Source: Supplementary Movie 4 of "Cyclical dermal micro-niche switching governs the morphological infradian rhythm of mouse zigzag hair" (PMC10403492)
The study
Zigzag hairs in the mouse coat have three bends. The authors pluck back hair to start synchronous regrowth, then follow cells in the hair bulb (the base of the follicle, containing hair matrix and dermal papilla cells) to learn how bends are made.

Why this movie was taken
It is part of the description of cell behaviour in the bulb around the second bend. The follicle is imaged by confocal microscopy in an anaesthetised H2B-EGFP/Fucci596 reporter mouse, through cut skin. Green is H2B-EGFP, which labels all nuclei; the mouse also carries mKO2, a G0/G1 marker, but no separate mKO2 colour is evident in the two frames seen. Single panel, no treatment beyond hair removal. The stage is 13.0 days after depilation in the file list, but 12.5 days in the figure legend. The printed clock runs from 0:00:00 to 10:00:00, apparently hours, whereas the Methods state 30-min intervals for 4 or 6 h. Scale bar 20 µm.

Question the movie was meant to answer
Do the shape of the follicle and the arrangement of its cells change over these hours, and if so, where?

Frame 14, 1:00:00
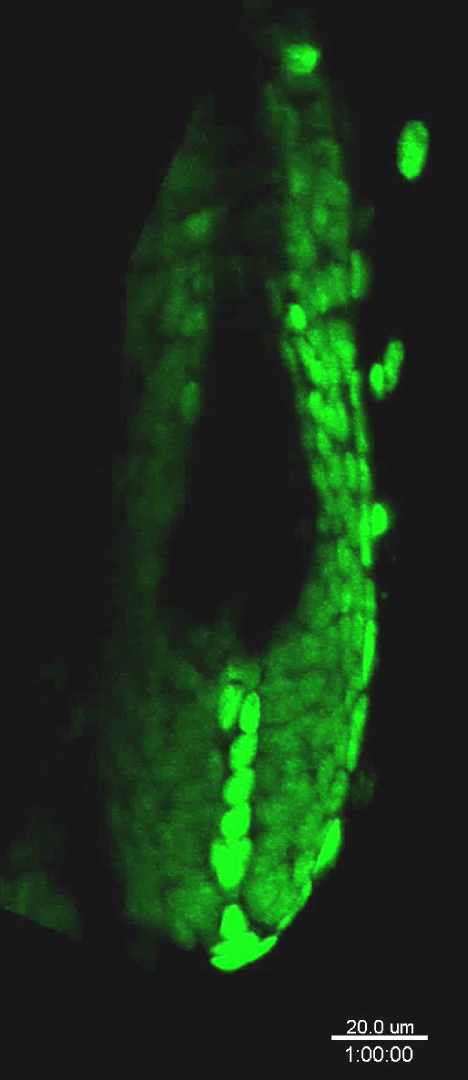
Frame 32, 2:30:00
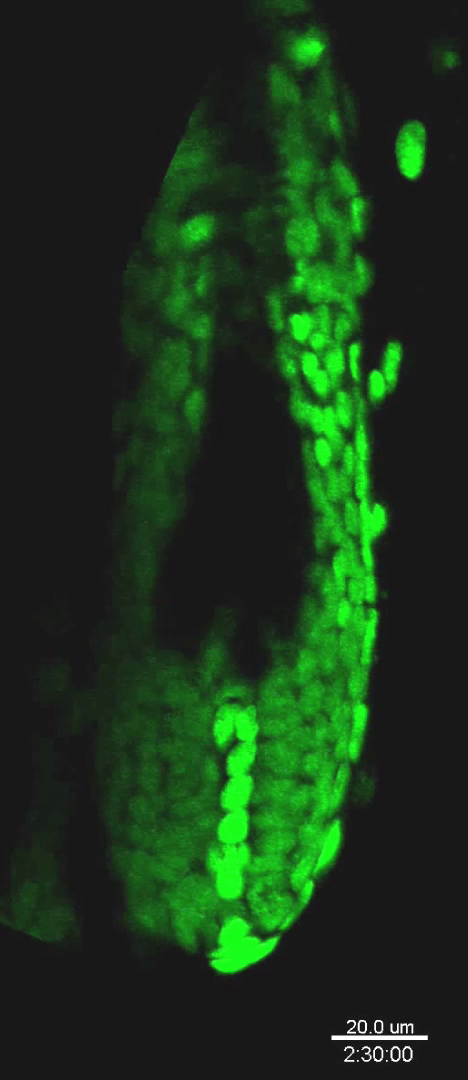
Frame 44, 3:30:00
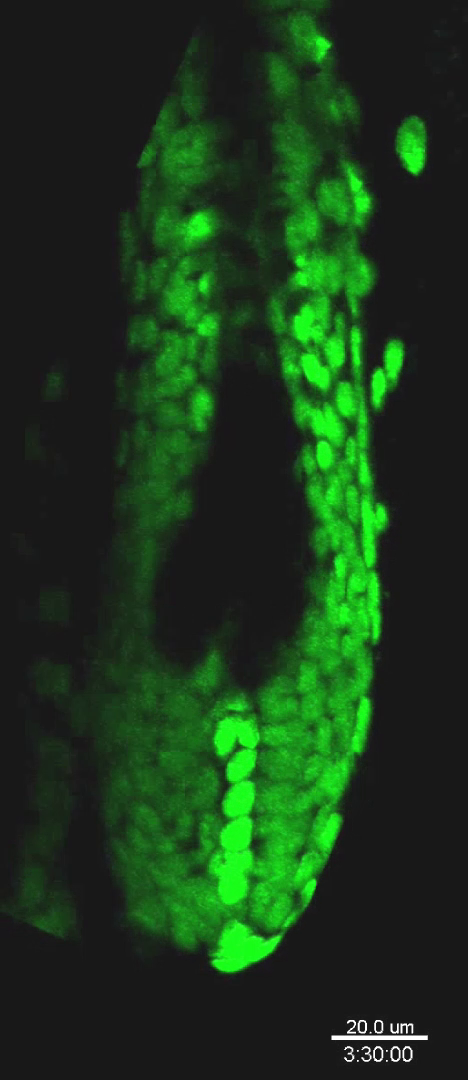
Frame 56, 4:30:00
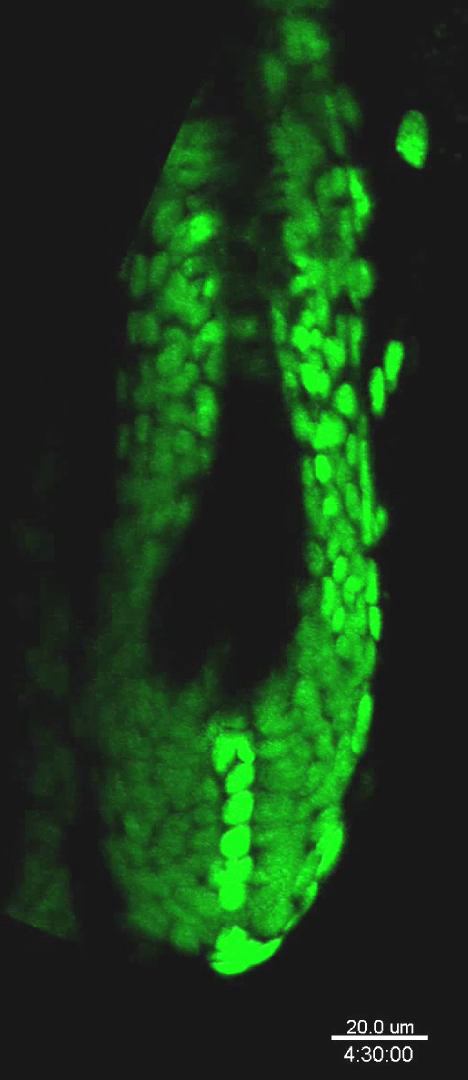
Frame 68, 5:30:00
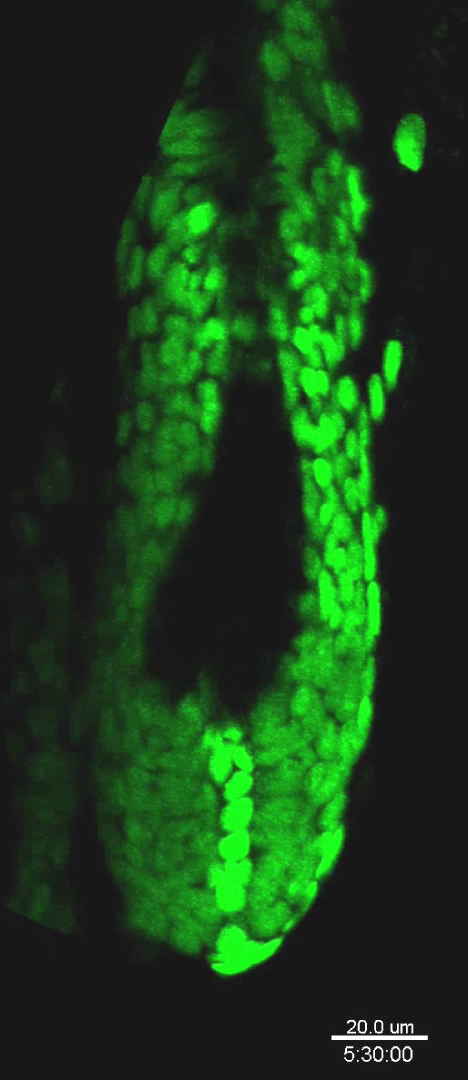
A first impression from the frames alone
The dark pre-shaft zone becomes skewed inside an almost unchanged follicle outline. Seen: at 1:00 the dark zone is roughly symmetric and lies in line with the papilla. By 10:00 its upper end is narrower and displaced toward the brighter wall, and its floor lies lower and spreads toward the fainter wall. The outer contour, base and nearby dermal cells change little. Inner nuclei of the fainter wall move toward the midline, so a pigment shadow alone is unlikely. Inference: the soft young shaft or precortex may tilt within a straight outer sheath, an internal step before an external bend. Established: the precortex is pigmented and probably accounts for the dark region. Rotation about the long axis could give a similar skew, because other outer nuclei enter the plane over the same hours.

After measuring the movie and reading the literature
One-sided sheath thickening squeezes the young hair
In one filmed hair follicle the dark core of the growing hair narrows and looks tilted over about ten hours because the cell layer on one side moves inward, which fits the one-sided sheath thickening that the authors themselves made this movie to show.

Limits first: this is one follicle in one displayed plane. The 3D axis, repetition in other follicles and the identity of the wall cells could not be tested.

The first reader reported that the dark pre-shaft zone becomes skewed in a nearly fixed outline. That is there. Between 1:00 and 10:00 the fitted midline goes from 4 to 9 degrees, rising in 12 of 18 steps, and the upper width falls from 20 to 11 um, in 17 of 18 steps. The lower width hardly changes and the midline shifts only 1-2 um at either end, so it is one-sided narrowing more than a tilt. The floor sinks 12 um, as does the papilla tip above a nearly fixed base. The outline is secure only on the bright side.

Tracked nuclei show where it comes from. Over 7.5 h, 14 of 14 upper inner points on the faint wall (6 distinct positions) move more than 5 um toward the midline; on the bright wall 0 of 12 inner and 0 of 11 outer points move more than 3 um. Dermal nuclei and base move 2 um or less. The faint wall brightens fourfold, but dimming the late frame does not move the edge.

Several measurements limit this. Outer nuclei of the faint wall also move in, 8 of 14 by more than 3 um, so true thickening is about 3-4 um and the rest is inward movement of the wall. The lower wall responds weakly, 4 of 11. Much of the width loss, though not its one-sidedness, fits a 15 um downward shift of the taper. A small rotation remains possible.

The best explanation is that one side of the inner sheath encroaches on the soft shaft (about 65%). Seen: one-sided inward motion. Untested: cell identity, compression and cause. The authors say the same of this movie: the Gata3/mKO2 inner root sheath thickens on one side and compresses the shaft. Fig. 2i marks the wall and shows the skewed zone, and Fig. 2m draws it. Figs S3 and S4 show other hair types at single times only. Movie 3 has 0 of 23 inner points moving in, but shows too little of the zone to count as a control.

What is left is numbers, and one oddity: outer nuclei climb while bright-side inner nuclei and papilla sink, at about a tenth of normal growth speed. Stalled growth under anaesthesia and incision is the simplest account (inference). Real, but already in the source paper.

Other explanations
1. Settling or retraction of papilla and inner layers, so that a fixed row samples a narrower part of the taper. For: papilla tip and floor sink 12 um; width-profile fit; 9 of 12 bright inner points move down. Against: it does not predict one-sided medial motion (14 of 14 versus 0 of 12). Real contributor; about 15% as main cause.
2. Small rotation or change of plane, or inward lean of the whole faint wall. For: outer nuclei enter and sharpen, and outer nuclei share the medial motion (8 of 14). Against: papilla, base, dermal and bright-wall nuclei remain trackable. About 15%; cannot be excluded without the z-stack.
3. Display gain: excluded as sole cause. Moving pigment shadow or early blur: not excluded as contributor; below 5%, since tracked nuclei move.
4. Rigid tilt of the shaft axis (first reader's inference): midline moves 1-2 um at either end; below 5%.

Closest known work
PMC10403492 (source; opened: passages and Figs 1-3): same event, same movie, same interpretation of one-sided thickening and shaft compression. Left as new: only the numbers for this one follicle (width, tilt, nuclear displacement) and the split between thickening and inward wall movement. PMC8724054 (sheep wool curvature, single-cell; listing only, not opened): same general topic. PMC5435888 (KROX20 shaft progenitors and pigment niche; listing only, not opened): relevant to the pigmented precortex, not to bends.

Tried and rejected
Absolute thresholds failed for early frames because the faint wall was too dim. Half-maximum outer contour was too noisy. Pure downward shift left a faint-side residual. Display gain rejected by dimming. Movie 3 could not serve as control for the upper zone. Matrix tracking was unreliable: 5 of 8 and 3 of 8 points passed.

